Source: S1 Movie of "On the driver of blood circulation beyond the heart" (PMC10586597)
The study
The authors use the vitelline (yolk) blood vessel network of three-day-old White Leghorn chick embryos (72 to 75 h incubation, about Hamburger-Hamilton stage 18-20) to ask what drives blood movement. They film vessels with the heart beating and after stopping it by injecting 3 M potassium chloride into the heart, and in other experiments change infrared exposure.

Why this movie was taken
It records blood in a vein at the region of interest, described in the methods as the midpoint of the anterior or posterior vitelline vein; which of the two is not stated. White LED light, colour camera, no fluorescent marker; red blood cells serve as natural tracers. The methods give a 32x objective for venous recordings and an incubator at 37 °C. Single panel. Printed labels mark the living embryo first and the postmortem state later, with time after euthanization (12:25 in the last frame, probably min:s). Playback speed and continuity between sections are not stated. Scale bar 100 µm.

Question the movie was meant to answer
How does the blood in this vein behave with the heart beating, and how does it behave after the heart is stopped?

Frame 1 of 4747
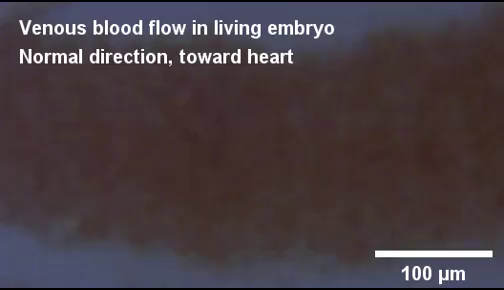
A vitelline vein of a three-day chick embryo carries blood back from the yolk sac, bringing oxygen and yolk nutrients to the heart. Its wall at this stage is mainly a thin endothelium with little supporting tissue, so the vessel is compliant and works at low pressure. The cells inside are mostly primitive erythrocytes, large and nucleated, and their haemoglobin absorbs the light and makes the blood its own tracer. Normally the looped, tubular heart pushes blood out through the vitelline arteries and capillary plexus, and the veins return it with a damped pulse.

The experiment asks how much of this movement needs the heartbeat. Injected potassium depolarizes the cardiomyocytes and arrests the heart; any later motion would then need another source, such as residual pressure, recoil of stretched vessels, tilt, fluid shifts or a drive at the vessel wall.

For now the embryo is alive, and the label gives flow toward the heart. The vein is well filled, with a dense red cell column roughly 180 µm across near the middle that reaches close to both borders. Individual erythrocytes blur together, probably through crowding, motion and limited image sharpness. One frame cannot confirm speed, direction or pulsatility.

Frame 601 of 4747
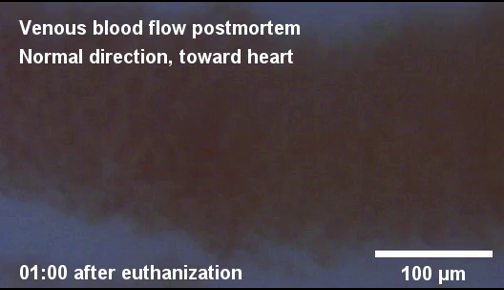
The embryo passes from a beating heart to potassium-induced arrest, yet the vein neither empties nor collapses in the first minute. While the heart beats, the red cell pattern is replaced completely between looks 1.3 s apart, so the cells cannot be matched; that fits fast transport but gives no speed and no test of a pulse. After an interval labelled "Euthanizing", the column is still about 180 µm wide and packed with erythrocytes, and only about 175 µm at 01:00, as expected if halted pumping leaves blood in a closed, compliant network.

Erythrocytes along the margin become just traceable in this first minute. They appear to travel the same way along the vein at roughly 7–8 µm/s, although the match is weak, and the denser midstream cannot be followed. The authors' label calls this direction toward the heart; the heart itself is out of view.

Stretched arteries and capillaries are probably still discharging into the veins as pressures even out. That drive should fade, so how long flow lasts matters: steady persistence would favour a slower source, such as fluid shifts, tilt or a drive at the wall.

Both borders shift the same way by roughly 15 µm, so the vessel is mostly displaced, and I would not infer constriction.

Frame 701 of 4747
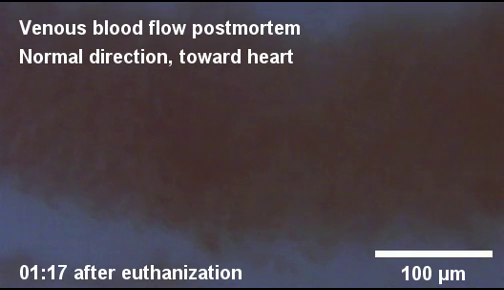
Red cells at the edge of the column keep moving more than a minute after the heart was arrested. Small clusters along the lower margin change outline within seconds as cells travel along the vessel at about 5–7 µm/s, nearly always the same way, which is the direction labelled heartward. The midstream is too crowded to follow, so this is the speed of the marginal layer and probably the slowest part of the stream.

The vein stays well filled, roughly 170–175 µm across, so inflow still nearly balances outflow. Stretched vessels upstream are probably still discharging, and 77 s is too early to rule that out: in arrested pigs, arterial and venous pressures met about 30 s after pentobarbital but kept changing for up to 10 min after ventricular fibrillation (PMC12495131).

At one end the lower border lies about 15 µm further in, roughly one erythrocyte wide. The upper border moves the same way, so tissue drift explains most of it, though a slight deflation may add to it.

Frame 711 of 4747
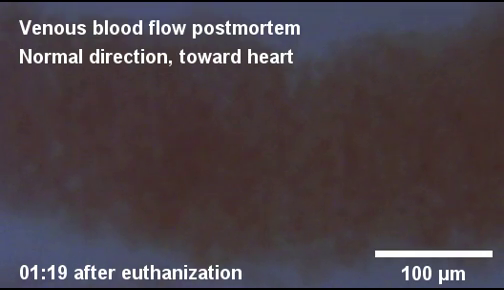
The vein as a whole has shifted sideways relative to the field between 01:17 and 01:19, while its blood column stays full. Its lower border lies about 25 µm further out at one end, and the upper border moves the same way, so the lumen has mostly been displaced rather than widened. The yolk sac membrane floats on soft yolk and could have drifted, but repositioning of the embryo or a cut in the recording would look the same. That makes the small inward border shifts I noted earlier more likely tissue displacement than deflation or loss of marginal cells.

Paler patches, roughly one cell wide, now break up the red cell column near the lower margin. They are probably plasma gaps between erythrocytes, which would show better if cells were slowing or locally sparser, though a focus change could also reveal them. With the whole vessel displaced, the altered cell pattern is not evidence for flow, and direction remains the authors' label.

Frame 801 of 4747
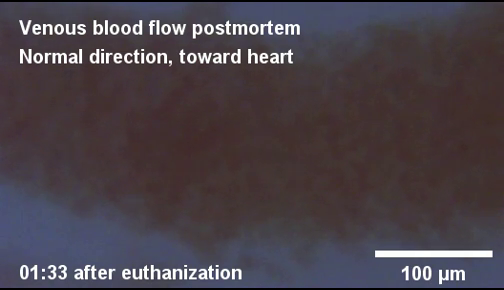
The vein returns toward its earlier position while staying well filled, and 93 s after arrest it has lost little blood: the column is about 165 µm wide, only some 10–15 µm narrower than at arrest. Its lower border moves inward by about 25 µm at one end, mostly between 01:19 and 01:25, then wavers by several µm. The upper border moves the same way where it is clear of the labels, so displacement explains nearly all of this shift. Slow to-and-fro movement of the soft yolk sac membrane probably contributes, and a recording cut is not needed to explain the return.

The cell-sized pale gaps seen at 01:19 do not persist, because the marginal erythrocytes are being carried along. They move lengthwise at about 7 µm/s in the labelled heartward direction, while the vessel drifts mainly sideways, so tissue drift does not account for it. Residual pressure could still be the drive. Midstream cells remain too dense to follow.

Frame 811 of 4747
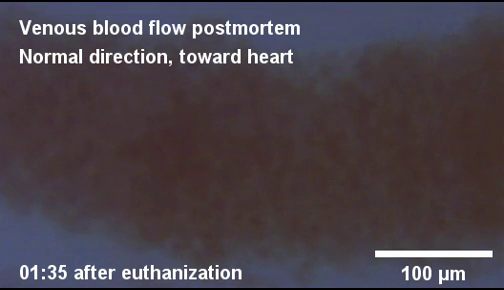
The vein is displaced sideways again between 01:33 and 01:35, staying full and about as wide as before. Its lower border shifts outward by about 15 µm at one end, and the visible upper border moves the same way by a similar amount, so the whole vessel has moved rather than dilated. Most of the shift is complete within about a second, with little further displacement at that end.

This is the second outward shift in roughly 16 s, and the earlier one reversed more slowly. That pattern strengthens the idea of a mobile yolk sac membrane, perhaps rocked by the embryo, the yolk or handling. Two shifts do not establish a rhythm, and they give no evidence of renewed heartbeat or active contraction of the vein wall.

The erythrocyte margin also looks different, but with the vein moving and focus soft, that cannot be separated into cell transport and displacement. This interval neither supports nor excludes the labelled flow toward the heart.

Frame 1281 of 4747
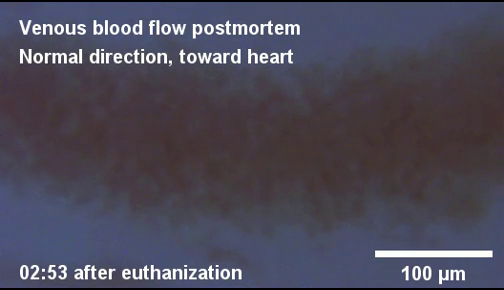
The vein is losing erythrocytes while those at its edge keep travelling. Near the middle of the segment the column goes from about 165 µm across at 01:35 to roughly 125 µm at 02:53, narrowing throughout and faster after about 02:15. The lower border moves in most and the upper border slightly, so sideways drift, including one abrupt outward shift near 02:12, cannot explain it.

Marginal erythrocytes move steadily along the vein in the labelled heartward direction, at about 6–7 µm/s early and nearly 10 µm/s by 02:50; until about 02:11 every comparison 1.3 s apart gives the same direction. Cells further in probably go faster, around 20–40 µm/s, but that match is weak.

Outflow of cells has therefore probably begun to exceed supply, as expected when stretched upstream vessels run down. The endothelium is not resolved, so the compliant vein may be deflating, or cells may be withdrawing from the wall behind a widening plasma layer. Ragged margins and more cell-sized pale gaps fit fewer packed cells, although sharper focus could exaggerate them. My earlier view that inflow roughly balanced outflow no longer holds well. The motion is real transport, but its drive is not shown.

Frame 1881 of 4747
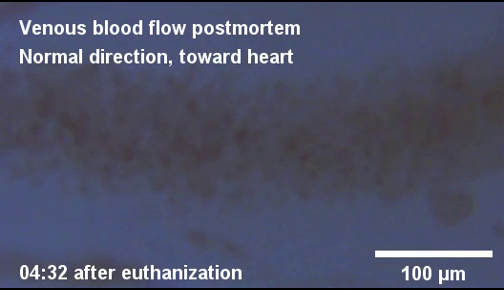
The vein is losing erythrocytes through its whole depth between 02:53 and 04:32, and the stream left inside probably runs faster. The column pales steadily, most clearly from about 03:00 to 03:48, as pale gaps open between single cells and small clumps across the lumen. It also narrows near the middle, from about 125 to 95 µm. Less haemoglobin in the light path fits cells leaving faster than they arrive, with plasma replacing them or the compliant vein flattening.

Marginal cells still move in the labelled heartward direction at about 12 µm/s until roughly 03:13. After that, single cells are sharper than before yet cannot be matched 1.3 s apart. Blur is therefore not the reason; most have probably moved too far, which would mean more than about 50 µm/s midstream. A narrower lumen passing a similar volume would speed its cells in this way, so this phase need not mean a stronger drive.

A rounded clump about 30 µm wide stays beside the lower margin as the column pulls away. It may be blood in a side vessel or erythrocytes stuck outside the main stream. A nearby elongated structure drifts only about 10 µm, so displacement explains part of the border's retreat. Loss of cells fits falling upstream supply, without excluding a wall drive.

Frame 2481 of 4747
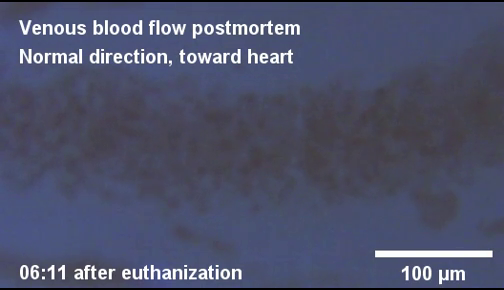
The vein has stopped thinning: between 04:32 and 06:11 its erythrocyte column stays about 90–95 µm wide near the middle, with little further paling. The cells inside are still streaming. Clumps and plasma gaps form a different pattern at each moment, and for most of this interval sharp single cells are replaced too quickly to match 1.3 s apart, so midstream speed is probably above about 50 µm/s. From about 05:40, cells along the upper side can just be matched, moving at roughly 50 µm/s in the labelled heartward direction, as the marginal cells did earlier.

The rounded clump beside the lower margin keeps roughly its size and drifts only about 10 µm, together with the nearby elongated structure. It is therefore probably held in the tissue, perhaps as blood in a side branch, and shows that the membrane is almost still while blood passes through the vein. Arrivals now roughly match departures.

Flow this brisk six minutes after arrest makes a quick pressure run-down a less complete explanation. Local shuffling does not fit a shared direction, but slow recoil, tilt, fluid shifts or a wall drive all remain open.

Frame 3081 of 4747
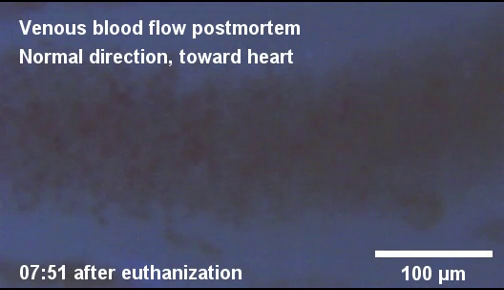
The vein is refilling with erythrocytes as its flow slows, more than six minutes after arrest. Its column widens near the middle from about 90–95 µm to roughly 115–120 µm, starting near 06:30 and continuing gradually, and by 07:51 it is denser, with fewer plasma gaps. The clump and elongated structure beside the lower margin drift only about 10–15 µm, mainly along the vein, while the column spreads out toward them, so displacement explains little of the change. Softer focus at 07:51 may exaggerate the closing of gaps.

Erythrocytes can now be followed across the lumen, and they all move in the labelled heartward direction. Midstream speed falls from about 50 µm/s near 06:20 to 40 µm/s near 07:00 and 23 µm/s by 07:45, with slower cells along both margins, the profile of a stream sheared by its walls. The tissue moves at only about 0.1 µm/s, so this is transport through the vessel.

More cells are probably entering this segment than leaving it, while the blood keeps its forward direction. Backflow from nearer the heart is therefore not supported; a slowing exit toward the stopped heart, with blood pooling behind it, fits better. What still feeds the vein, whether recoil, tilt, fluid shifts or a wall drive, is not shown.

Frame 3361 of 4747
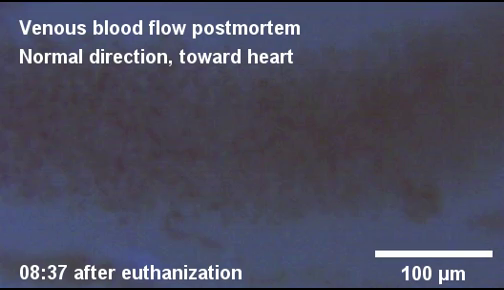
The vein holds on to its refill and gains a little more blood between 07:51 and 08:37, with the column near the middle going from about 117 to roughly 130 µm. The clump and elongated structure beside it drift about 10 µm toward the vein, so displacement accounts for much of the border movement and the net gain is small.

Single erythrocytes with plasma gaps between them reappear from 07:59 to 08:13 while the column stays wide. The closing of gaps I reported at 07:51 was therefore partly a focus effect, although the widening stands. The gaps fade again later, too ambiguously to show tighter packing.

Blood is still flowing more than eight minutes after arrest. Midstream erythrocytes travel at about 20 µm/s and those along the two margins at roughly 14 and 8 µm/s, almost always in the labelled heartward direction and past landmarks that barely move. Supply now slightly exceeds outflow. The one-way motion argues against backflow or sloshing as the source of the extra blood; pooling behind the stopped heart fits, and slow redistribution or a wall drive could still feed the stream.

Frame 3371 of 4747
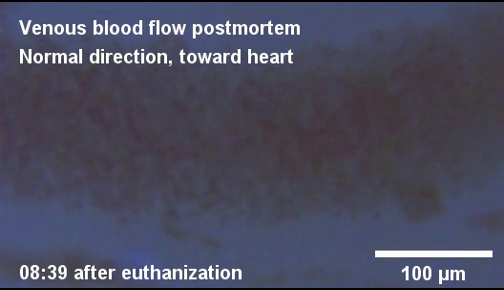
The vein stays filled over these two seconds, with its erythrocyte column still about 130 µm wide near the middle and no measurable gain or loss of blood. The clump and elongated structure beside the lower margin barely move, so the tissue is nearly still here, unlike during the earlier sideways shifts.

Single cells and small plasma gaps stand out again by 08:39. A column this wide is unlikely to exchange enough blood to loosen its packing so quickly, so sharper focus is the better explanation; it also suggests that the fading of gaps just before was not tighter packing.

With cells sharp and landmarks still, flow shows directly. Between one look and the next, the erythrocyte pattern slides along the vein in the labelled heartward direction, by about 10–15 µm midstream and roughly half that along the lower margin. That is around 10 µm/s, in line with the slowing stream just before, though it comes from a single pair of moments. The source of the drive remains unresolved.

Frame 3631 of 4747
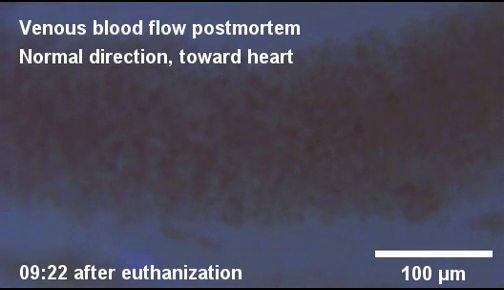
The vein keeps filling while its stream slows to less than half. Midstream erythrocytes go from about 15 µm/s near 08:45 to roughly 7 µm/s by 09:20, and marginal cells from 6–10 to about 4–5 µm/s, always in the labelled heartward direction beside landmarks that shift by only a few µm. The column near the middle widens slightly, from about 128 to 138 µm.

Erythrocytes seem to pack unevenly along the vein. At the end nearest the rounded clump, the column darkens from about 08:53 to 09:14, and plasma gaps there become scarce. Focus softens meanwhile, but the darker stretch remains at 09:22, when single cells and gaps are distinct again elsewhere in the segment. Because cells travel away from that end, it is the upstream one: a richer batch of cells may be arriving from the plexus, though local blur is not excluded.

Slowing and filling together suggest that blood is leaving toward the heart less readily than it arrives, so it pools in this compliant vein. Transport clearly continues nine minutes after arrest, but its drive remains unidentified.

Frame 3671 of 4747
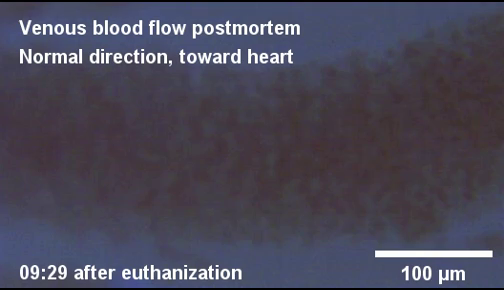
The whole vein moves sideways again, and its blood keeps flowing slowly through the shift. Between 09:22 and 09:24 its lower border and the rounded clump beside it shift outward together by about 25 µm, then drift back by several µm. The upper border follows, and the column stays about 140 µm wide near the middle, so the vessel has neither dilated nor gained a measurable amount of blood. The jump is faster than the partial return, as in the shifts near 01:19 and 01:34, so handling or settling of the embryo remains plausible; nothing suggests a heartbeat.

By 09:29, single erythrocytes and plasma gaps are distinct at the end near the clump, while the opposite end blurs. The denser packing I reported there was therefore probably at least partly a focus effect, though a dense batch could also have moved on. Once the jump is over, midstream cells still slide along the vein at roughly 5–10 µm/s and marginal cells more slowly, in the labelled heartward direction. The displacement is across the vessel, so it does not produce this lengthwise motion.

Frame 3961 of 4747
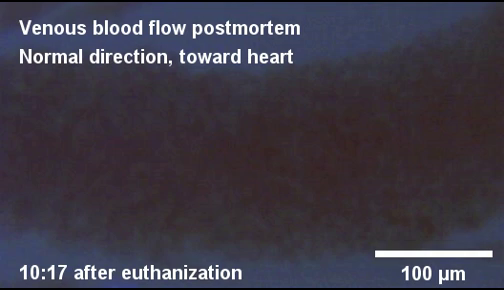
The vein continues to fill as its flow weakens, and ten minutes after arrest it approaches the width it had with the heart beating. Its erythrocyte column widens near the middle from about 140 to roughly 160 µm, gradually. The lower border moves out by about 15 µm and the upper border slightly the other way, so sideways drift does not explain it. The column now merges with the clump beside it, which no longer serves as a clear reference.

Midstream erythrocytes slow from about 7 to 4 µm/s, and marginal cells from 3–4 to about 2 µm/s, still in the labelled heartward direction. Plasma gaps become scarcer from about 09:45. The abrupt darkening near 10:05 also affects the tissue outside the vein, so it is a change of illumination or exposure and not evidence for more haemoglobin.

Cells are still arriving faster than they leave, and because they keep moving forward, backflow is not the source. Pooling behind the stopped heart, fed by slow inflow from the plexus, fits best. Filling this late is hard to explain by run-down of a drained vein alone, but a weakening forward push meeting a stalled outlet would do it; the drive itself is not shown.

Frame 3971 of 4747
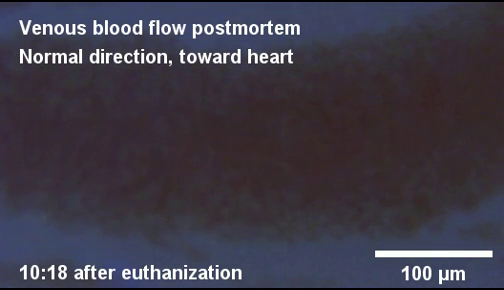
The whole vein shifts sideways again with the soft yolk sac membrane while staying filled with erythrocytes. Between 10:17 and 10:18 its lower border moves inward by about 15–20 µm, and the visible upper border moves outward by roughly 10–15 µm. Near the middle the column keeps about the same width, so the vein has been displaced, with no clear sign of draining or constriction.

Most of the movement is done within half the interval. It runs opposite to the earlier fast jumps, which also argues against the rhythm of a recovering heart. Settling of the embryo or yolk, handling or a recording cut all remain possible.

A dark patch beside the lower margin is again separated from the column by paler tissue. If this is the earlier clump, its merging with the column was at least partly due to displacement or blur. The preserved width still supports the refill, but the moving, blurred cells reveal neither flow nor its direction here.

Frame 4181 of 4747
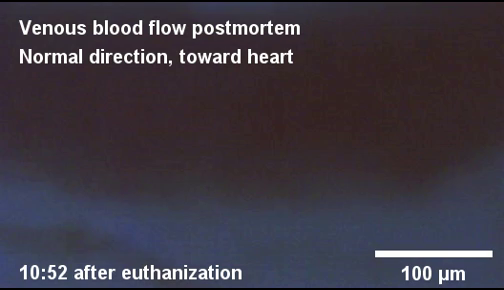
The vein drifts sideways with the soft yolk sac membrane, stays filled with erythrocytes, and still carries them slowly along. Its lower border moves inward by about 30 µm between 10:18 and 10:52, mostly after 10:25, slowing by about 10:47. The dark patch beside it keeps pace, and the band of pale tissue between them stays about as wide, so the column is not pulling away from its surroundings. The upper border also moves outward and partly leaves the field, so width cannot be measured well, but nothing suggests draining.

This slow drift continues the direction of the fast jump at 10:17, whereas the drift after earlier jumps ran back. Settling of the embryo or yolk, or handling, is therefore more likely than elastic return alone.

Until about 10:34, midstream erythrocytes move along the vein at roughly 5 µm/s in the labelled heartward direction, and cells nearer the margins more slowly. A stream faster in the middle than at its edges is flow, not drift of the whole vessel. By about 10:35 single cells and plasma gaps fade, but the vein's edges soften too, so lost focus explains this better than tighter packing. From then on, flowing and stationary blood would look alike.

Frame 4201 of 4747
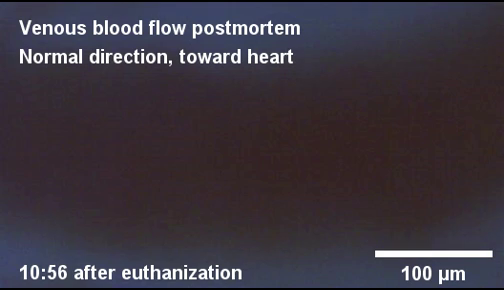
The vein is still well filled almost eleven minutes after arrest, and with both borders back in view its width can be judged again. Near the middle the erythrocyte column is roughly 165 µm across, allowing for soft edges, so it kept all of its late refill while its upper border was out of the field.

The whole vessel jumps sideways by about 45 µm at its lower border, and the upper border moves the same way. Nearly all of this happens between 10:54 and 10:55, leaving no sign of dilation, contraction or a heartbeat. Because the jump undoes the slow drift and brings the vein back to mid-field, the observer probably re-centred the embryo. That could also explain the earlier fast outward jumps, which I attributed too readily to membrane movement; the slower drifts may still be tissue settling.

Single erythrocytes remain unresolved, so this moment cannot tell continuing slow flow from pooled, stationary blood.

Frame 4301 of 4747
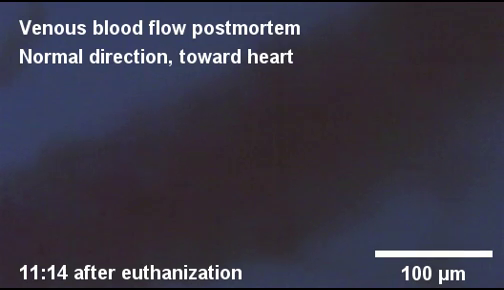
The vein's network comes into view because a different stretch is probably being brought under the objective: between 10:59 and 11:10 its course tilts and new neighbours appear faster than growth or remodelling could produce. This fits my idea that the observer repositions the embryo, although large sliding of the yolk sac membrane is possible.

At 11:02 a narrow vessel runs beside the vein, at 11:03 a forked branch joins its upper side, and at 11:04 thin branches about 15–20 µm wide meet its lower side. They are probably tributaries from the capillary plexus, dark enough to hold some erythrocytes eleven minutes after arrest. Such branches could supply blood for the late refill, and they make a side-branch origin for the earlier clump more plausible, but no cell is seen entering the vein.

Measured across its tilted axis, the column is roughly 130–150 µm wide at 11:14, so this stretch is also well filled. Being a different site, it cannot show gain or loss. Cells sharpen briefly around 10:58–11:07, and in the first second of that, before the field moves, they slip by only about 5 µm in the labelled heartward direction. That is a hint of slow flow from one pair of moments; afterwards the moving field hides any transport.

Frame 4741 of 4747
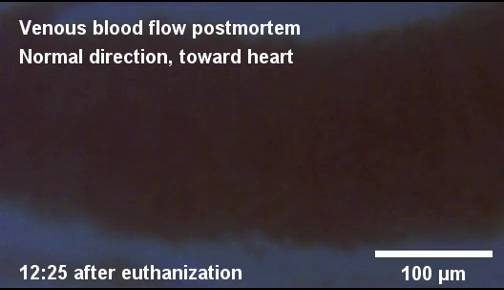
The vein is as full 12 minutes after arrest as it was with the heart beating, and its blood has slowed almost to a standstill. After branches pass through view again near 11:19, the field settles by about 11:22 and sharpens by 11:25. The erythrocyte column is then about 175–180 µm wide near the middle, and both borders stay within a few µm until 12:25. The outline resembles the stretch seen at the start, but after the move the greater width is not firm evidence of further filling.

Erythrocytes in the midstream still creep in the labelled heartward direction at roughly 2–3 µm/s, those near the upper border at about 1–2 µm/s, while cells at the lower border are essentially stationary. The vessel outline does not move lengthwise at all in this minute, so the creep is not tissue drift, although it is close to the limit of what blurred, dense blood can show.

Across the movie, the vein thinned while its cells streamed too fast to follow, then refilled as the flow decelerated, without changing direction where it could be measured. That is what a compliant vein would do if a fading forward push met a stalled exit at the heart. Recoil, tilt, fluid shifts and a wall drive could each supply the push and are not separated; that the direction is heartward rests on the authors' label.

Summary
The vitelline vein returns blood from the yolk sac to the heart through a compliant, thin-walled vessel. With the heart beating, primitive erythrocytes packed it as a column about 180 µm wide. After potassium stopped the heart, the vein did not empty at once and was still about 165 µm wide at 01:35, with marginal cells creeping along at about 7 µm/s. Erythrocytes then left faster than they arrived: the column thinned to about 125 µm by 02:53 and 95 µm by 04:32, with plasma gaps opening throughout. It stayed near 90–95 µm until about 06:30, while sharp single cells passed too quickly to match 1.3 s apart, probably above 50 µm/s midstream. The vein then refilled, to about 130 µm by 08:37 and 160 µm by 10:17, as midstream speed fell from about 50 µm/s near 06:20 to 20 µm/s at 08:00, 7 µm/s at 09:20 and 4–5 µm/s by 10:30. A probable repositioning near 11:00 ends that width record; from 11:25 to 12:25 the vein was full, with a creep of 2–3 µm/s. Sideways shifts of the whole vein came from tissue movement or repositioning, with no sign of heartbeat or wall contraction.

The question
With the heart beating, the vein is densely filled, but its cell pattern is replaced within 1.3 s, so speed and pulsatility cannot be measured here. After arrest, blood keeps moving for at least ten minutes. Wherever cells can be followed, at the margin from about 01:00 to 03:13 (frames 601–1400) and across the lumen from about 06:20 to 10:34 (frames 2450–4060), they travel one way, faster in the middle than at the edges, past almost stationary landmarks. No reversal was found. Evidence is weak in the first minute, indirect from 03:13 to about 05:40 and absent while blurred after 10:35; the final creep is near the limit. The authors' label calls this direction heartward; the heart is out of view. In their second venous movie, cells move the opposite way while the label says reversed and then this way when it says normal. The flow is not a simple fade: cells were slow along the margin early, probably fastest while the vein was thin, then slowed steadily. The drive remains unidentified.

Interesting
1. The vein refills while its flow slows and keeps its direction. Backflow is therefore unlikely; a forward push meeting a stalled exit at the heart, with blood pooling behind it, fits better. I am fairly sure of the width and speed changes, not their cause. The authors' second venous movie also shows thinning and later refilling. Tracking cells at several sites on a level stage, with the vein clamped on the heart side in some embryos, would test this.

2. Plasma gaps open across the lumen as the column narrows, most clearly from 03:00 to 03:48, and cells then become too fast to match. The vein may be receiving cell-poor blood, or flattening so that fewer cells overlap; a narrower lumen passing a similar volume would also speed its cells. I am moderately sure of the gaps and less sure of the speeding. Full-rate tracking, with plasma and endothelium labelled separately, would show whether wall or cells retreat.

3. A rounded clump about 30 µm wide stays beside the column from about 03:27 to at least 09:29, near the upstream end, while blood streams past it. It may be blood held in a side branch or erythrocytes caught outside the main stream; branches joining the vein near 11:03–11:04 make a side branch plausible. I am unsure. Endothelial labelling with depth-resolved imaging could decide.

